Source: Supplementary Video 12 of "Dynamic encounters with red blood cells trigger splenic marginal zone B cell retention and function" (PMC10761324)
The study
The authors study how spleen marginal zone B cells sense blood flow. CD97 on these cells can bind CD55 on red blood cells. In cultured cells they use an optical trap (C-trap) to pull on CD97 through CD55-coated beads and follow the cell's response.

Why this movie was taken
It is the second example for the PBM mutant of mouse CD97, which lacks its last C-terminal residues (SSESGM, the PDZ-binding motif). A HEK293T cell expresses PBM CD97–Scarlet (shown green) and the anillin–GFP biosensor for active RhoA (shown blue). A trapped 2.2 µm CD55-coated bead touched the cell for about 30 s and was then pulled away (methods: 2 µm/s). White circle: pulling area. Blue arrowhead: pulling point; its appearance marks the start of pulling and its disappearance the end. Single panel; printed clock in minutes:seconds, 0:00 to 0:16. Scale bar 3 µm.

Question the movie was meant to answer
In a cell with this CD97 mutant, does the active RhoA signal at the bead site change when the bead is pulled, and if so, when and for how long?

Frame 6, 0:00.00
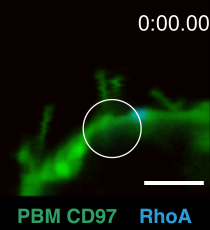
The HEK293T cell displays mutant CD97 along its plasma membrane and on several thin, filopodium-like protrusions, so loss of the PDZ-binding motif has not prevented the receptor from reaching the surface. Brighter CD97 patches beside the pulling area are probably folded membrane or receptor-rich vesicles.

CD97 is an adhesion GPCR. Its extracellular EGF domains bind CD55, and a self-cleaved GAIN domain holds the outer fragment to the seven-pass membrane core. From other work, tension on this fragment may expose a tethered agonist, and CD97 can signal through Gα12/13 and RhoGEFs to load RhoA with GTP. The missing tail motif could normally dock PDZ proteins that anchor the receptor or position such GEFs; the pull will test whether the RhoA response needs it. The anillin reporter binds RhoA-GTP, so local enrichment reports active RhoA, not total RhoA.

The arrowhead is absent, so pulling has not begun, although the unlabelled bead should already have been in contact for about 30 s. Active RhoA is already concentrated in one compact cortical focus at the border of the pulling area, with very little elsewhere. This could reflect bead contact or spontaneous cortical RhoA activity; without a pre-contact frame, I can't distinguish them. It is the baseline for judging any force response.

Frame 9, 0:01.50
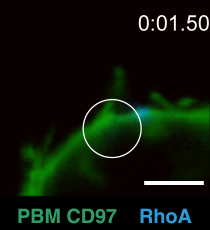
The cell keeps a stable zone of active RhoA at its cortex before any pull: the anillin reporter stays in the same compact focus at the border of the pulling area, with no clear gain or spread, and the arrowhead is still absent. Because the focus lasts 1.5 s, it is not a momentary flicker, and RhoA is probably being reloaded with GTP there about as fast as it is switched off. That doesn't yet tell bead contact from spontaneous activity.

Mutant CD97 is mobile inside the cell. Bright receptor-rich bodies beneath the membrane shift and separate, another appears briefly below the RhoA focus, and by now all have faded, leaving a thin membrane line. This favours vesicles over the membrane folds I also suggested; they probably left the focal plane, since half a second is short for fusion or breakdown. Active RhoA doesn't follow them. The filopodia-like protrusions sway and leave focus too, so receptor brightness here shouldn't be read as a force response.

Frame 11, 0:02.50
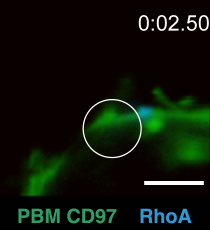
The cell holds its active RhoA zone steady while receptor-rich membrane moves around it. The anillin reporter remains in one compact cortical focus at the border of the pulling area, with no gain beyond flicker, and the arrowhead is still absent, so this remains pre-pull baseline.

A rounded CD97-rich body, about 1 µm across, comes into view just beneath the RhoA focus and stays for the rest of the interval, while a broader, blurred one appears deeper in the cytoplasm. Their return supports the earlier view that such bodies leave and re-enter the focal plane. They are probably endosomes or secretory carriers; receptor content alone can't tell which. The nearer one brings no visible rise in active RhoA, so local receptor abundance is not setting this signal.

Over the same second, the cell edge on the far side of the pulling area from the RhoA focus loses almost all its CD97 signal. Lateral diffusion would be too slow to clear several micrometres of membrane, so this edge has probably tilted or moved out of focus.

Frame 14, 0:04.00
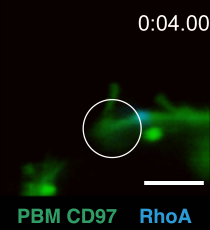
The cell's active RhoA zone stays attached to its cortex while the edge shifts slightly inward. The anillin reporter keeps its compact shape and similar strength, and over 1.5 s it moves about a quarter of a micrometre with the neighbouring CD97-lined membrane. That fits RhoA-GTP held at membrane or cortex rather than on a passing vesicle. The arrowhead is still absent, so this is not a response to pulling. The far edge sinks further than the focus, so whole-cell drift alone doesn't explain it; slow retraction or tilt is probably involved.

The rounded CD97 body separates from the membrane, moving nearly 1 µm in the first half second, then partly doubling back and slowing. If it is one body throughout, that speed and reversal suit motor-driven transport of an endosome or carrier, though cytoplasmic jostling is possible. Active RhoA neither follows it nor weakens as it leaves, strengthening the case that nearby receptor stores don't set this focus.

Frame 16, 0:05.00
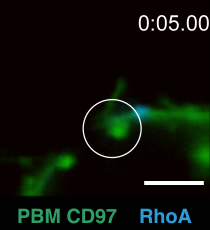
The cell still holds its active RhoA zone at the cortex before the pull. The anillin reporter keeps its strength and compact shape, and the arrowhead is absent, so resting RhoA activity at this site has now lasted 5 s. The focus and its membrane move back outward by about 0.3 µm, and the far edge sharpens again. That reversal weakens my suggestion of slow retraction; tilt, elastic sway or focus drift fits better.

Receptor-rich bodies remain very mobile. The one beneath the RhoA focus is gone within half a second, and half a second later a broader, blurrier one lies under the membrane inside the pulling area. The gap means I can't say they are the same. At the far edge, a body appears about 1.7 µm from where one was, then barely moves; if it is one carrier, over 3 µm/s is fast for motor transport, so a different body entering focus is plausible. The CD97-rich body inside the pulling area brings no RhoA gain beyond flicker, and it could be an internal carrier rather than receptor gathered at the bead.

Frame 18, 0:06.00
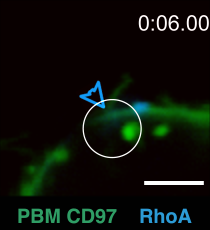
The pull begins: the arrowhead first appears at 6.00 s, so the bead has probably been loading CD55-bound mutant CD97 for at most half a second. At 2 µm/s it could have travelled up to 1 µm, yet the cell shows no membrane tether or bulge at the pulling point. The adhesion may still be slack, or a tether may be too faint or out of focus.

The older RhoA zone is brightening slightly, by about 15% since 5.00 s and beyond its earlier flicker, while its membrane goes on moving outward, about 0.4 µm since 4.00 s. Both changes started before the arrowhead, so neither can be credited to the pull; a small tilt or refocusing of the edge could produce them together. This zone lies nearly 2 µm from the pulling point, which makes spontaneous activity likelier than bead contact. Nearer the pull, only faint reporter lies at and beneath the membrane inside the circle, and it predates the arrowhead. Receptor-to-RhoA signalling often takes seconds, so this doesn't yet test the PDZ-binding motif.

The CD97 body moves about 0.6 µm along and away from the membrane before the pull, then nearly stops, favouring an internal carrier over receptor gathered at the bead.

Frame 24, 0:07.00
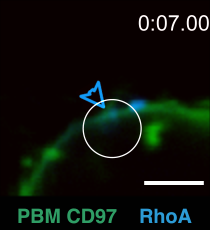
The cell is gathering active RhoA near the pull. By 7.00 s the faint anillin reporter in the circle has become a small membrane patch, roughly half a micrometre from the pulling point and about twice as bright as at 6.00 s; the gain is already visible half a second after the arrowhead. CD97 in the same stretch of membrane stays level, so that membrane coming into focus explains the gain poorly. The place and delay would suit RhoGEFs acting near loaded CD97.

The change is not confined to this site, however. The older cortical zone has also brightened, by about a quarter since 5.00 s and starting before the pull, and the adjoining far edge, nearly invisible at 6.00 s, is now a continuous CD97-lined membrane carrying some reporter, mostly because it has come into focus. A broader rise in cortical RhoA therefore remains possible, and the patch must persist to count as a response.

The membrane still shows no clear tether or bulge, and the filopodium beside the pulling point fades, probably out of focus.

The CD97-rich body in the circle moves about 0.9 µm away from the pulling point within half a second and meets its neighbour. They then look like one elongated body, through clustering, overlap or possibly fusion. This further supports internal carriers rather than receptor held by the bead.

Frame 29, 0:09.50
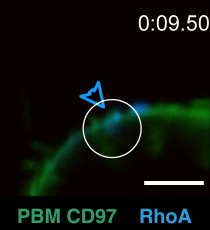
The cell builds up active RhoA near the pull while its edge begins to retract. The anillin reporter patch in the circle holds its new level to 8.00 s, then strengthens by about 40% into a distinct cortical spot, brightest at 9.50 s, about 3.5 s after pulling began; reporter just beneath it also rises. CD97 in the patch membrane stays level, so refocusing explains the gain poorly.

The rise is regional rather than confined to the pull. Reporter along the far edge climbs by about half over the same interval with little change in its CD97, although the membrane nearest the circle is still coming into focus. The older zone instead dims by about 15%, and the edge beyond it stays almost free of reporter, so this is not a uniform change across the cell.

A lag of about a second to the first gain suits Gα12/13-type recruitment of RhoGEFs; in other HEK293 experiments CD97 activated Gα12 and Gα13 (PMC12384904). The mutant receptor may thus still raise RhoA-GTP without its PDZ-binding motif, but a spontaneous regional pulse remains possible.

After moving outward until about 7 s, the edge now moves 0.2–0.4 µm inward at both RhoA sites and the far edge. No clear tether follows the bead.

The joined CD97-rich bodies separate by 8.00 s and then fade, so they had clustered or overlapped rather than fused.

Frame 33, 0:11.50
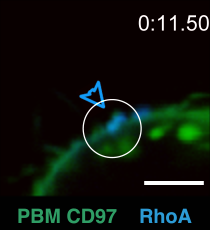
The cell strengthens and widens its active RhoA zone as its edge retracts. Between 9.50 and 11.50 s, the anillin reporter in the circle grows step by step from a small spot into a cortical patch about 1.2 µm long, about 1 µm from the pulling point, and outshines the older zone from 10.00 s. Gradual growth suits continuing RhoGEF activity, perhaps with RhoA positive feedback, and is compatible with mutant CD97 signalling without its PDZ-binding motif.

The patch is the strongest part of a wider rise: reporter along the far edge also gains about half while its CD97 hardly changes. The edge beyond the older zone shows no such gain, and the older zone itself dims by about a quarter, so RhoA is rising on one side of the cell edge and falling at the former centre. That could be RhoA activity spreading from the pull, or a spontaneous regional pulse that includes it.

The edge moves a further 0.2–0.4 µm inward from the older zone to the far edge, while the membrane beyond the older zone stays put. This local retraction isn't whole-cell drift, and RhoA-driven myosin contraction could cause it, though recoil after the bead lets go would look similar.

Blurred CD97 bodies gather beneath the patch as it grows. Two much brighter ones appear suddenly at 11.50 s beyond the circle, without a matching RhoA gain, so they are probably carriers entering focus.

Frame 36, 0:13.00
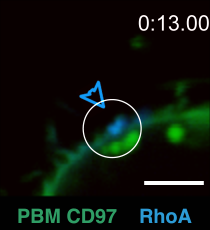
The cell's RhoA response reaches its peak: the anillin reporter patch in the circle gains only about a tenth more to 12.50 s and is level at 13.00 s, 7 s into the pull. Local RhoGEF activity is probably now balanced by GTP hydrolysis, or the reporter is near saturation. The far edge has stopped gaining reporter too, so the regional rise levels off together. A spontaneous pulse remains possible.

The edge continues to retract, and faster than the patch. The patch moves about 0.2 µm inward, while the CD97-lined membrane withdraws further and CD97 thins out at the patch, which comes to lie on the outer side of that line. The reporter is intracellular, so the patch probably occupies a small CD97-poor bulge or a membrane fold at another height.

The older zone fades steadily to less than half its pre-pull strength. Real RhoA loss, or defocus as its own membrane withdraws, could explain it.

CD97-rich bodies beneath the patch sharpen and brighten by 13.00 s without further RhoA gain, so they are probably carriers entering focus. Beyond the circle, the smaller body vanishes by 12.50 s and the larger moves about 0.6 µm toward the patch, at a speed suiting motor transport. No clear tether is visible.

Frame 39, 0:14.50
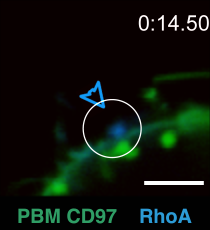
The cell's RhoA response near the pull is now declining although the arrowhead remains. The anillin reporter patch in the circle shortens to a rounder spot, then dims by about a fifth by 14.50 s, 8.5 s into pulling. Reporter along the far edge holds its level, which makes bleaching a poor explanation and the decline local. GTP hydrolysis has probably overtaken RhoGEF activity, through GAP feedback, receptor desensitization or lost tension if the unseen bead detached. A spontaneous pulse would also rise and fall like this.

The patch now contains almost no CD97 and lies about 0.3 µm outside the retracting CD97-lined edge. That membrane stays sharp, but because the patch is no longer on it, its sharpness cannot show that the patch is still in focus. A bulge moving out of the focal plane could contribute to the loss.

The older zone has almost disappeared, which weakens simple competition between the zones, since it doesn't recover as the patch falls.

CD97-rich bodies remain bright beneath the fading patch, again uncoupled from RhoA. Outside the cell, a receptor-bearing spot nears the membrane at nearly 2 µm/s, too fast for ordinary actin-driven retraction; it is probably a swaying filopodium crossing focus or a drifting membrane fragment.

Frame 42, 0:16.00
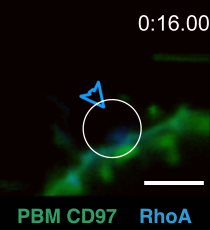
The cell lets its RhoA response near the pull run down while cortical RhoA appears elsewhere: the anillin reporter patch loses nearly half of its remaining brightness and spreads into a faint, diffuse trace by 16.00 s, 10 s after pulling began. Its broadening means that defocus probably adds to the loss. Reporter rises instead along the edge beyond the older zone, which had carried little throughout, and a mixed CD97 and reporter spot brightens on the far edge, about 3 µm from the patch. General bleaching is therefore a poor explanation; these could be new RhoA zones or membrane entering focus.

The edge in the circle and on the far side is still retracting, now well over 1 µm inward since about 7 s at roughly 0.15 µm/s, so inward movement outlasts the RhoA peak, as contraction by already recruited myosin would.

RhoA-GTP hydrolysis at the patch has probably outpaced loading. The arrowhead remains, but at 2 µm/s a still-travelling bead would be about 20 µm away, and no tether is visible, so force on CD97 may have ended earlier.

Overall, active RhoA near the pull doubled within about a second, peaked about 6–7.5 s into the pull and then fell. That suggests the PDZ-binding motif isn't strictly required, but reporter also rose along the far edge, so one cell can't exclude a spontaneous regional pulse; unpulled cells are needed.

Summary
This HEK293T cell carries mutant CD97 on its plasma membrane, filopodium-like protrusions and mobile internal bodies, so the mutant still reaches the surface. Pulling CD55 should load CD97's outer fragment. From other work, CD97 can act through Gα12/13 (PMC12384904) and RhoGEFs to load RhoA with GTP, which the anillin reporter binds. Mechanical stimuli also phosphorylate the PDZ-binding motif and release the scaffold DLG1 (PMC9101421), a link this mutant should lack.

From 0 to 5.5 s, before the pull, the cell already held one compact zone of active RhoA at the border of the pulling area. Pulling began by 6.00 s. Reporter inside the circle doubled by 7.00 s, held to 8.00 s, grew again to a peak near 12.50 s, and fell to a faint trace by 16.00 s. Reporter on the far edge rose over the same seconds but did not fall; the older zone brightened slightly until about 7.5 s, then faded. From about 7 s the cell edge in and beside the circle retracted by over 1 µm. CD97-rich bodies, probably carriers, moved without matching RhoA changes.

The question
Yes, active RhoA changed after pulling began. A patch 0.5–1 µm from the pulling point doubled within about 1 s of the arrowhead, without a change in local CD97, strengthened again from 8.5 s, was strongest at 12.00–13.50 s, about four times its level at 6.00 s, and had mostly gone by 16.00 s. It stayed above half its peak for roughly 8 s. The 6.00, 7.00, 11.50, 13.00 and 16.00 s frames show this.

The movie answers only partly. It shows the timing, but not that force on CD97 caused the rise: the bead is invisible, no tether is clear, and reporter rose along the far edge too. The arrowhead never disappears, so recovery after pulling is unseen. In the companion movies, wild-type cells gain reporter spots in the circle about 2 s after the arrowhead and the T419G cells show no clear gain, which fits a response that survives loss of the motif. However, in the other cell with this mutant, faint reporter was already rising before its arrowhead. Single cells cannot show whether the motif alters the size or duration of the response.

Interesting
1. The cell edge retracts at roughly 0.15 µm/s from about 7 s, from the older zone across the circle to the far edge, while the edge beyond the older zone stays put. It had moved outward from 4 to 7 s, starting before the pull. RhoA-driven myosin contraction could cause the retraction; in other mammalian cells, Rho pulses are followed by myosin at the cortex (PMC7710677). Elastic recoil after bead release is an alternative. The movement is clear; the cause is low confidence. Test with a myosin reporter, ROCK inhibition and fast z-stacks.

2. The active RhoA patch is left on the outer side of the retracting CD97-lined membrane, about 0.3 µm outside it at 14.00–14.50 s and almost without CD97, although the reporter is intracellular. A fixed channel offset does not explain this, since both signals overlapped earlier. It may be a small CD97-poor bulge or membrane at another height. The separation is visible; the cause is uncertain. Test with a general membrane dye and z-stacks.

3. The older zone fades as the patch grows, yet does not recover when the patch falls, while reporter on the far edge stays high and appears late beyond the older zone. RhoA activity may be shifting along the cortex, or the zones may be independent pulses. Moderate confidence in the sequence, low in any link. Test with unpulled cells, uncoated beads, a second RhoA sensor and repeated pulls at different distances.

